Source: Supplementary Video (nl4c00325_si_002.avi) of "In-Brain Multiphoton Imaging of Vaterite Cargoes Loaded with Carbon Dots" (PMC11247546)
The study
The authors make fluorescent phenylenediamine carbon dots, load them into porous calcium carbonate (vaterite) particles about 500 nm across, measure their optical properties, and test them as imaging agents in cultured cells and in the brain vessels of living mice.

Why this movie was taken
It is the in vivo test. Carbon dot–vaterite particles were injected into the bloodstream of a mouse and the brain was imaged by two-photon microscopy through a cranial window. Purple is Texas Red joined to 70 kDa dextran, which stains the blood plasma and so outlines the vessels; green is the carbon dot fluorescence used to find the particles. Single panel, 50 frames, apparently a time series of one field. The caption says only "Video recording of in vivo imaging": particle shape (spherical or elliptical), imaging depth, time after injection, frame interval and scale are not given.

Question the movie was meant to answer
Can green particle signal be detected in the living brain, where is it relative to the stained vessels, and does it change position over time?

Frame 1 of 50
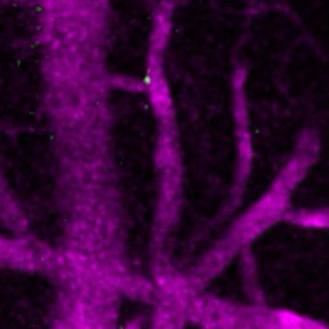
The cerebral vessels of a living mouse form a branching network here: one very wide trunk, several mid-sized vessels that join near its lower course, and thin side branches, some probably capillaries. The calibre and convergence suggest surface vessels, perhaps venules, though neither flow direction nor vessel type can be read from one frame. Blood normally carries oxygen and nutrients through such a network, while endothelial cells sealed by tight junctions keep large molecules in the plasma. The Texas Red–dextran fits that barrier being intact, since it fills the lumens and leaves the tissue between them largely dark. Blood cells exclude the dye, so they probably contribute to the mottling inside the trunk, along with detector noise.

The experiment asks whether carbon dot–vaterite particles, at about 500 nm far narrower than a capillary, travel with this blood, lodge at the wall or leave the vessel. The strongest carbon dot signal sits where a short connecting branch meets a mid-sized vessel, at the edge of the lumen. This could be a particle or cluster held at the endothelium, or one caught in passing. Weaker specks lie mostly beside the trunk, outside clearly stained plasma; they may be particles in dim vessels, autofluorescent cells or noise. Only persistence or movement can separate these.

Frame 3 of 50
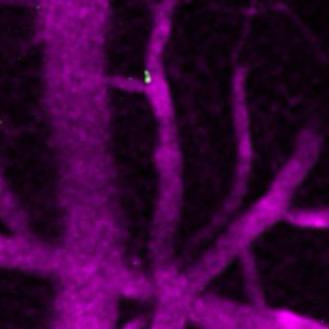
The vessel junction still holds its carbon dot signal at the same lumen edge while blood presumably keeps flowing past. Free particles would normally be swept on between frames, so a source that stays is probably retained: stuck to the endothelium, wedged at the branch mouth, or taken up by a cell at the wall. The support is modest so far, because neighbouring frames share noise and appear blended, so three frames are not three independent sightings. The signal now extends along the wall as two touching spots, the brighter one nearest the branch mouth. This could mean a second particle arriving, a cluster reorienting, or more of a fixed cluster coming into focus. A focal shift is plausible, because a faint capillary beside the trunk fades while another thin vessel sharpens.

Most of the weak specks beside the trunk have gone, so they were not stable deposits in this plane; passing particles, noise and defocus all remain possible. The trunk's mottling has also smoothed, making detector noise a likelier main cause than blood cells. Plasma dye remains confined to the lumens, with no visible leak at the junction.

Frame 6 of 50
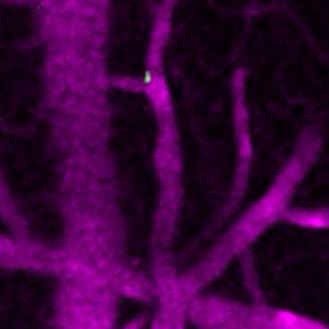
The vessel wall at the junction keeps hold of its carbon dot signal through frame 6, which strengthens the case for retention over a particle caught in passing. The two-part signal is strongest at frame 4, nearly double its frame 1 total, then merges and shrinks to one elongated, compact source, with nothing seen leaving. That makes a newly arrived particle less likely and a fixed cluster tilting or crossing the focal plane more likely. Thin capillaries beside the trunk sharpen meanwhile, so small brain movements with breathing or heartbeat may contribute.

A weaker carbon dot speck shows along the edge of the short connecting branch in frames 3 to 5, lies slightly closer to the trunk by frame 5, then nearly fades. Because neighbouring frames blend, this needs only one or two real sightings, so a particle passing along the branch fits as well as one held there. The small spot near the lower convergence also persists, but it carries mainly Texas Red signal, so it is probably a capillary seen end-on. Plasma dye shows no new leak or gap in filling, so no blockage is evident.

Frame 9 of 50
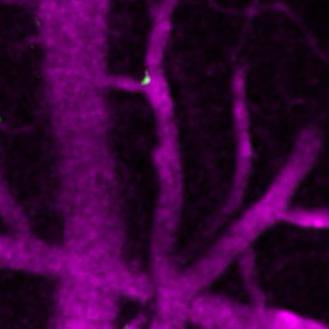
The vessel wall keeps its carbon dot cargo at the branch mouth through a ninth frame, but the signal is redistributed within that spot: it stays compact at first, then extends toward the short connecting branch, leaving a thin tail along the mid-sized vessel. A cluster pivoting in the flow, or slowly rolling along the endothelium, could do this. Yet the short branch can now be traced further toward the trunk, a distant capillary sharpens and the spot near the lower convergence fades, so a focal shift exposing another part of a fixed cluster is at least as likely.

Most of the source overlaps plasma dye, while one edge shows carbon dot signal alone. That fits attachment at the wall, but blur prevents telling the luminal surface from uptake by an endothelial cell. The branch remains filled with dye, so the cargo does not visibly block plasma access.

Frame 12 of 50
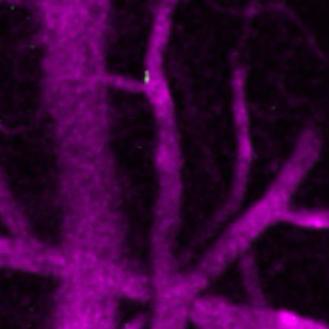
The vessel wall still holds the carbon dot source, but the part facing the short branch fades over frames 10 to 12, leaving a narrow streak along the mid-sized vessel's edge, just beside the branch mouth. The extension seen at frame 9 was therefore temporary. No fragment appears downstream, so a fixed cluster tilting in the flow or shifting through focus fits better than a particle migrating into the branch, although a piece shed between frames would be missed, and blending of neighbouring frames would make even a sudden loss look gradual. The focal evidence is mixed: the small spot near the lower convergence and the capillary at the trunk's upper outer edge dim, but other capillaries hold or brighten.

The remaining source gives signal in both channels, even at the lumen edge. Carbon dots can emit broadly, so this may be spillover, and the overlap I noted earlier is weak evidence that the cargo lies in plasma.

The short branch now seems to continue faintly across the trunk, so it may pass over or under it rather than join it. Plasma remains confined to the vessels.

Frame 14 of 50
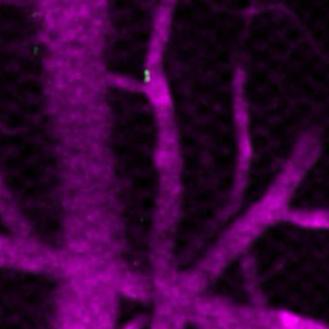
The vessel wall keeps its carbon dot source at the same edge, just beside the branch mouth, through frame 14. The narrow streak resolves again into two touching spots along the wall, much as at frame 3. A form that returns without the source moving fits a retained cluster of at least two parts, tilting or passing through focus, better than particles arriving and leaving. The upper part now gives purer carbon dot signal than the lower, which still mixes with Texas Red.

A weak speck at the trunk's outer edge lies close to where one lay at frame 12, but not at quite the same spot in between, so it may be a dim particle, an autofluorescent cell or noise.

The short branch's faint continuation across the trunk is lost, leaving my suggestion that it crosses the trunk unsupported. Vessel calibres and dye filling hold steady; the faint texture across the tissue is regular and field-wide, so it is image noise rather than plasma leak.

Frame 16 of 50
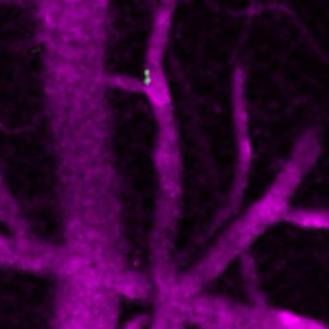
The vessel wall keeps hold of its carbon dot cluster. At the branch mouth the two touching spots hold their place and order along the wall through frame 16, with only slight changes in brightness, so nothing suggests rolling or release here.

The speck beside the trunk's outer edge changes shape and fades from frame 14 to 16. Blending of neighbouring frames could stretch one sighting to three frames, but signal has recurred within this small patch since about frame 9, with only slight shifts, which makes random noise less likely. It could be a dim particle held at or near the wall, or an autofluorescent cell such as a perivascular macrophage.

The spot near the lower convergence briefly brightens in both channels at frame 15, then dims to mainly Texas Red signal. That weakens my earlier reading of a capillary seen end-on; a fixed, broadly emitting source, either a particle or cellular autofluorescence, now fits at least as well.

Faint capillaries beside the mid-sized vessel and in the far upper tissue emerge as the regular texture fades, so focus or noise changed, while plasma stays within the lumens.

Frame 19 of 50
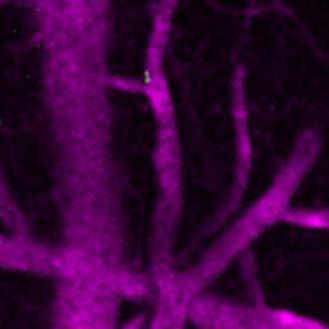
The vessel wall still holds the carbon dot cluster beside the branch mouth, but its signal weakens and narrows. The two spots dim to a thin, weak streak by frame 18, with more mixed signal, and begin to brighten again at frame 19. Both remain distinguishable at the same sites and nothing appears downstream, so tilting or partial defocus fits better than release; bleaching cannot be excluded, though the signal has recovered from similar dips before.

The vessels give no clear sign of a common focal shift: the faint capillary beside the mid-sized vessel barely changes, and others fade or sharpen separately. The trunk-edge speck fades and the spot near the lower convergence dims, leaving their identity open.

A weak speck sits at the short branch's edge in frames 17 and 18, then fades. With neighbouring frames blended this could be a single sighting of a passing particle, a fixed source or noise. Faint cross-banding in the mid-sized vessel could be passing red cells excluding dye, or scan noise. The plasma shows no leak.

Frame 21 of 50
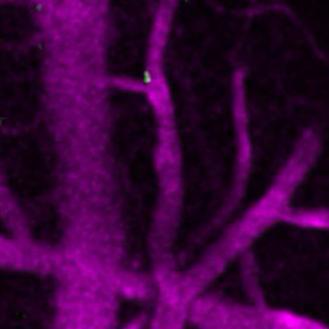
The vessel wall still holds its carbon dot cluster, and the signal recovers from the thin, mixed streak of frame 19 to a brighter, broader source at the same site by frame 21. Permanent bleaching or loss of cargo would not reverse like this, so tilting or a return to focus better explains the dip. The purest carbon dot signal lies on the side facing away from the mid-sized vessel, while the rest still mixes with Texas Red. This fits attachment at the wall but cannot show whether a cell has taken the cargo up.

The spot near the lower convergence also reappears, mainly in Texas Red, and two dim specks strengthen beside the trunk's upper outer edge. Their return alongside the cluster's suggests fixed sources re-entering focus, though new arrivals remain possible.

The mid-sized vessel's cross-banding largely keeps its pattern at frame 20, then softens, which weakens my passing red cell reading. Plasma stays confined.

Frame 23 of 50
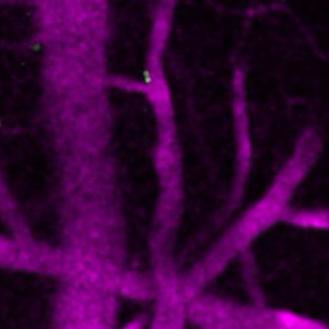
The vessel wall still holds the carbon dot cluster, whose two touching spots stay in the same order at the same site and separate slightly more clearly by frame 23. Both were already resolvable within the broad source of frame 21, so at least two parts have been held together throughout, with tilt or focus probably deciding how well they separate.

Beside the trunk's upper outer edge, the lower speck strengthens into a compact carbon dot source slightly farther from the trunk, while the upper one nearly disappears. These opposite changes weaken my suggestion that both were simply re-entering focus together. The stronger speck lies near the end of a faint capillary reaching the trunk's edge, so it could be a particle slowed or caught there, although an autofluorescent perivascular cell remains possible.

The spot near the lower convergence fades as a short capillary segment sharpens elsewhere, consistent with slight brain movement. Plasma stays confined to the vessels.

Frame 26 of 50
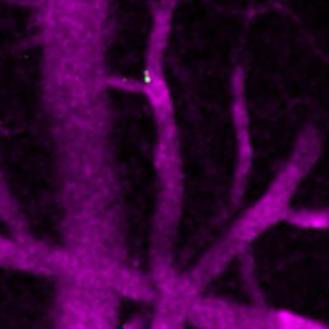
The vessel wall still holds the two-part carbon dot cluster, but its parts now change in opposite directions: the lower one, nearest the branch mouth, brightens, while the upper one dims and mixes more with Texas Red signal. Both keep their sites, so tilting or uneven refocusing fits better than transfer of cargo between them.

The source beside the trunk's upper outer edge nearly fades by frame 24 and is gone by frame 25, when a smaller speck appears farther from the trunk and stays through frame 26. A particle may have moved, but two separate sources changing in visibility are equally possible. A capillary at the trunk's edge sharpens as the first source vanishes, so simple defocus of a particle lodged in that capillary, my earlier suggestion, is now less likely.

A dim speck appears along the short branch at frame 26, perhaps a passing particle or noise. Plasma remains confined, and the branch stays filled.

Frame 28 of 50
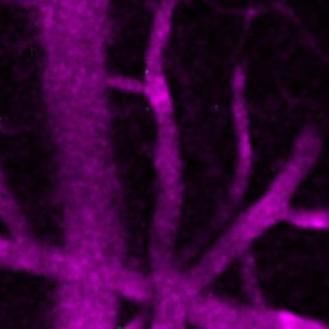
The vessel wall may have released most of its carbon dot cargo, or the cluster may have left the imaging plane; this is the first near-complete loss of signal at the site. Both parts dim at frame 27 but keep their places. By frame 28 the part nearest the branch mouth, until now the brighter, is gone and only a faint speck remains at the site farther along the wall.

Flow could have pulled a weakly held cluster off the endothelium, and the dimming at frame 27 does not argue against a sudden loss, since neighbouring frames blend. A focal shift is possible but poorly supported: the capillary at the trunk's outer edge fades somewhat, while other capillaries and the vessel borders stay as sharp as before. A faint speck one vessel width below the branch mouth is no clear fragment, because a similar speck lay at that spot in frames 1 and 2. Return of the pair would favour refocusing or tilt; lasting absence would favour release.

Another dim speck holds its place in the tissue beyond the mid-sized vessel for two frames, its identity unknown. The short branch's speck has gone. Plasma still fills both vessels at the junction, with no visible leak.

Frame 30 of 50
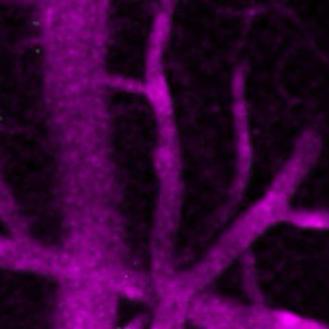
The vessel wall at the branch mouth now shows no distinct carbon dot signal: the last trace at the upper site is gone by frame 29, and neither part returns by frame 30. Release into flow becomes somewhat more likely, because by frame 30 the capillary at the trunk's outer edge reappears and the short branch is traceable to the trunk again, yet the cluster stays absent. Two frames are too few to exclude a different focal depth, and no fragment can be followed leaving.

Elsewhere, dim specks appear beside the trunk's upper outer edge at frame 29, and two stand out by frame 30, the lower one near that returning capillary. This revives a source held in or beside the capillary, whether particle or autofluorescent cell. A source between the lower vessels, at the field's edge, strengthens and then fades, while faint specks appear near the convergence only at frame 30; their identity is open.

Plasma still fills the junction without visible leak, so losing the signal left no detectable wall damage.

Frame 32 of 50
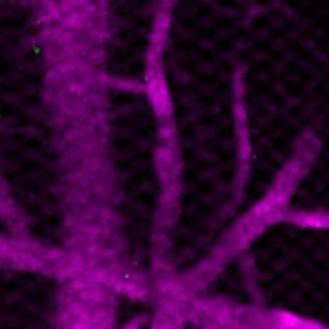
The vessel wall at the branch mouth may still hold some carbon dot cargo: after no distinct signal at frame 31, a faint speck reappears by frame 32 at the lumen edge, at the site of the cluster's part nearest the branch mouth. That slightly weakens complete release, but one dim speck could be a remnant, a refocused or turned edge of the cluster, a new arrival or noise.

The lower speck beside the trunk's upper outer edge strengthens at frame 31 into nearly pure carbon dot signal and stays put, so a held particle or an autofluorescent perivascular cell fits better than noise. Near the lower convergence, a pair of specks shows from frame 30; the brighter one, over the vessel, peaks at frame 31 with mixed signal, then dims. Since neighbouring frames blend, this rise and fall could be a single sighting of a passing particle rather than one held in place, while the dimmer one sits on the fixed, Texas Red-rich spot seen earlier.

Dark bands in the mid-sized vessel keep their places as regular texture returns across the tissue, so image noise fits better than passing red cells. The vessels remain filled, with no localized plasma leak.

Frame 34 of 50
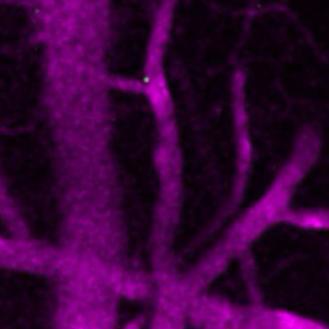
The vessel wall at the branch mouth again shows a clear source, which brightens from the faint speck of frame 32 into a compact spot by frame 34, at the same lumen edge. Its site is that of the cluster's former part nearest the branch mouth. A retained cluster that turned or refocused explains this, and so does a new particle caught at the same favourable site: the stepwise brightening cannot decide, because blending of neighbouring frames would make a sudden arrival look just like this. My lean toward release after frame 28 is therefore weaker but not excluded. The part that lay farther along the wall stays absent, so it may have detached or be out of focus. The signal is strong in both channels, so it cannot be assigned to carbon dots alone.

The brighter speck near the lower convergence is gone by frame 33 and the trunk-edge speck nearly so by frame 34, so their retention is uncertain. Thin capillaries in the upper tissue stand out a little more, though reduced background texture could explain that without a focal shift. Plasma stays confined and the branch filled.

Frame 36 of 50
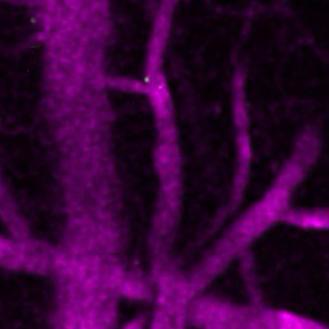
The vessel wall at the branch mouth keeps its recovered source through frame 36: it stays compact at the same lumen edge and only narrows slightly. The absence of drift supports cargo held there, but the part that once lay farther along the wall does not return, so partial loss remains possible.

At frame 36 a tiny source with mixed signal appears inside the mid-sized vessel, across from the branch mouth. It could be a particle in the plasma, passing or newly caught, or a piece of the cluster; a single frame cannot separate these from noise, and no transfer is seen.

Beside the trunk's upper outer edge, a carbon dot speck brightens at frame 35 slightly below the frame 34 speck, then stays put, with a fainter one near the capillary there. Two blended frames could be one sighting, so this may be a different particle passing as well as a fixed source, whether particle or autofluorescent cell. That capillary sharpens while others in the upper tissue and lower beside the trunk fade, so no common focal shift is clear. Plasma remains confined.

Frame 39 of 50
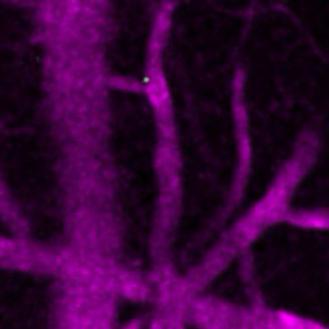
The mid-sized vessel probably carried a second particle, passing or briefly held. The tiny source inside its outline, across from the branch mouth, peaks in both channels at frame 37 at the same spot, leaves a trace at frame 38 and is gone by frame 39. It is too bright in both channels for noise to be likely, but its lack of drift does not prove holding: neighbouring frames blend, so a single sighting would produce just this rise and fall. In projection it could sit in the lumen or on the vessel's upper or lower wall. No departure is seen, and a focal shift is possible, although the surrounding capillaries do not change together.

The branch-mouth cargo stays as one compact source at its lumen edge throughout, still mixed in signal, so firm retention there holds. The cluster's former part farther along the wall remains absent.

The trunk-edge speck fades at frame 37 while the capillary there stays visible, so a particle that left or a change in the source itself fits at least as well as defocus. Plasma dye remains confined, and the junction stays filled.

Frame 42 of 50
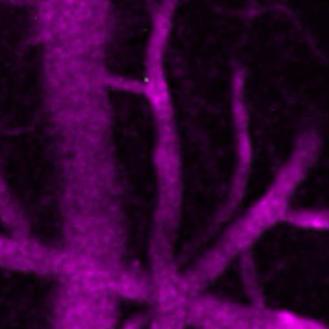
The vessel wall still holds its cargo at the branch mouth, but the source shrinks and dims from frame 39 to 41, and stays low at frame 42, without moving along the lumen edge. The decline lasts longer than blending of neighbouring frames would produce, so a fixed source slowly defocusing or tilting fits better than a particle coming loose in one step. The vessels are equivocal: the faint capillary beside the mid-sized vessel and one in the upper tissue dim, while those at the trunk's outer edge hold. Bleaching or slow loss of carbon dots cannot be excluded, though earlier dips reversed.

The spot near the lower convergence returns at its old site, mainly in Texas Red. Its repeated reappearance there fits a fixed structure, either a capillary seen end-on or an autofluorescent cell, better than carbon dot cargo.

The second particle's site across from the branch mouth stays empty, as expected if it passed or was released. Plasma remains confined, and the branch stays filled.

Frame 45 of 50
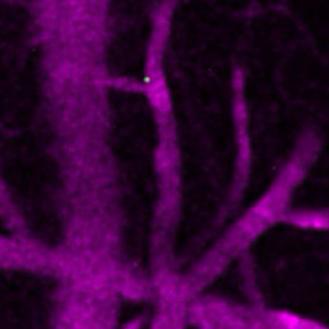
The vessel wall at the branch mouth still holds its cargo: the source brightens stepwise from the small, dim spot of frame 42 to a full, compact one by frames 44 and 45, without shifting along the lumen edge. This recovery argues against the bleaching or gradual carbon dot loss I left open at frame 42, and supports a fixed source moving back into focus or turning. A new particle landing on exactly this spot is possible but less likely. The signal is mixed, with a slight carbon dot excess on the edge facing away from the vessel. The part that once lay farther along the wall is still missing, so partial detachment earlier remains possible.

Some vessels suggest a focal change too: the short branch can again be traced into the trunk's outline, while the thin capillary beside the trunk and the spot near the lower convergence fade. Other dim specks appear in different places without a traceable path, so no particle transport is shown. Plasma remains confined, and the branch stays filled.

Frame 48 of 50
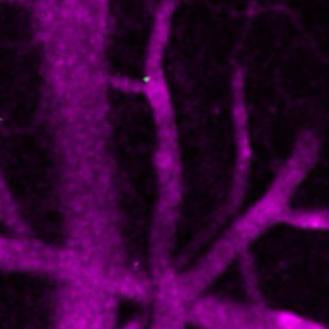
The vessel wall still holds its cargo at the branch mouth through frame 48. The source dims at frames 46 and 47 without moving, then brightens again at frame 48 and widens slightly across the wall, toward the vessel, with the side facing the short branch giving purer carbon dot signal. A retained cluster tilting, or another part of it coming into focus, fits this. The widening does not run along the wall, so it is not the return of the part lost there.

The fixed source near the lower convergence strengthens from a trace at frame 45 to a compact spot by frame 47 and persists, still mainly in Texas Red. A small, similarly Texas Red-rich bulge appears on the thin side vessel's wall, probably a branch turning through the plane. Upper capillaries recover a little meanwhile, so refocusing is one explanation; neither site needs an arriving particle.

Brief specks beside the trunk show no traceable path. Plasma stays confined, and the branch remains filled.

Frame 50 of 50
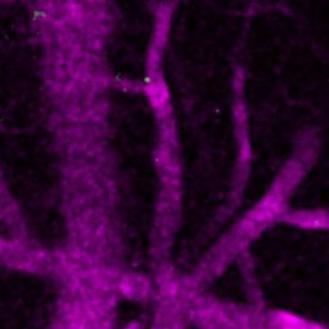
The vessel wall still holds its cargo at the branch mouth in the last frame. The source, still slightly widened and bright at frame 49, dims and shrinks back to one compact spot, and the part lost from farther along the wall has not returned.

An irregular patch beside the trunk's upper outer edge appears faintly at frame 49 and spreads by frame 50, in a zone where specks have come and gone since the start. It could be a particle cluster arriving, or an autofluorescent perivascular cell entering focus. Specks also appear at frame 50 along the short branch and at the mid-sized vessel's edge, but the whole image turns grainier, much as in frame 1, so noise may explain many. One in the tissue sits where a faint Texas Red-rich spot already lay, so it may be no new arrival. The short branch's dye signal also dips, without a visible gap.

Overall, the movie supports one long-lived, probably wall-held source, with an interruption and a lasting change from two parts to one. It shows no traceable transport, proven crossing into tissue or visible plasma leak.

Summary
Cerebral vessels carry plasma through a wide trunk, mid-sized vessels and thin branches. The endothelium normally keeps large molecules inside, and the Texas Red–dextran stays within the lumens in all 50 frames, with stable calibres and no visible leak; its signal in the trunk falls only about 5%. Frame interval is unknown, so times are frame numbers. Neighbouring frames share noise and appear blended over about three frames, so brief events look longer and sudden ones look gradual.

The main carbon dot source sits at a mid-sized vessel's wall, beside a short branch's mouth. It is already there at frame 1, so its arrival was not seen. For most of frames 3–27 it shows two touching parts along the wall, brightening and dimming together or separately. Both dim at frame 27; the part nearest the branch mouth is gone by frame 28, the other by frame 29, and the site is empty at frames 29–31. One spot returns at frame 32, at the near part's site, recovers by frame 34 and remains to frame 50, with dips near frames 41 and 47. The part farther along the wall never clearly returns. Capillaries fluctuate independently of each other and of this source, so a common focal shift is not well supported, although tilt or a small shift cannot be excluded. The branch stays filled with dye. A second source lay within the mid-sized vessel's outline at frames 36–38. Other specks, mostly beside the trunk, came and went.

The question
The movie answers partly. Carbon dot-channel signal is detectable in the living brain, most convincingly at the branch mouth (frames 1–28 and 32–50). That source lies at the lumen edge; blur prevents separating the luminal surface, endothelial uptake and a cell just outside. Mixed signal at many frames, and no pre-injection view, mean its identity as vaterite is inferred.

Position changes are not shown clearly. The main source keeps its site, and its loss and return (frames 27–34) could be release and replacement, turning or refocusing; both fit a sudden step softened by blending about as well as a gradual change. The source at frames 36–38 could be a single sighting of a passing particle, and vanishes without a visible departure. Specks beside the trunk (frames 14, 36, 50) have no traceable path. Neither circulation nor crossing into tissue is demonstrated.

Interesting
First, the source persists beside a branch mouth, and a spot reappears there after an empty interval. Disturbed flow or local endothelial adhesion could favour capture there; a resident autofluorescent cell could look similar. In other work, nanoparticles targeted to the transferrin receptor bound brain endothelium at capillaries and venules but not arterioles (PMC8257611), so vessel type may matter, though these particles are different. Stable location is well supported, the cause is not. Pre-injection imaging, emission spectra, an endothelial label and many mapped branch points would test this.

Second, two parts precede the loss, but only the one nearest the branch mouth returns. A cluster may have shed a piece, left and been replaced, or changed orientation, or vaterite may have dissolved or recrystallised. Confidence is low. Fast volumetric imaging without frame averaging, with separately labelled carrier and carbon dots, would separate these.

Third, sources recur beside the trunk's upper outer edge, including an irregular patch at frames 49–50. Perivascular macrophages could hold cargo or autofluoresce, or particles could lodge in the faint capillary there. Recurrence in this region is moderately supported, longest at frames 9–16 and 30–33; identity is unknown. Macrophage labelling, unloaded-particle and uninjected controls, and later histology would help.

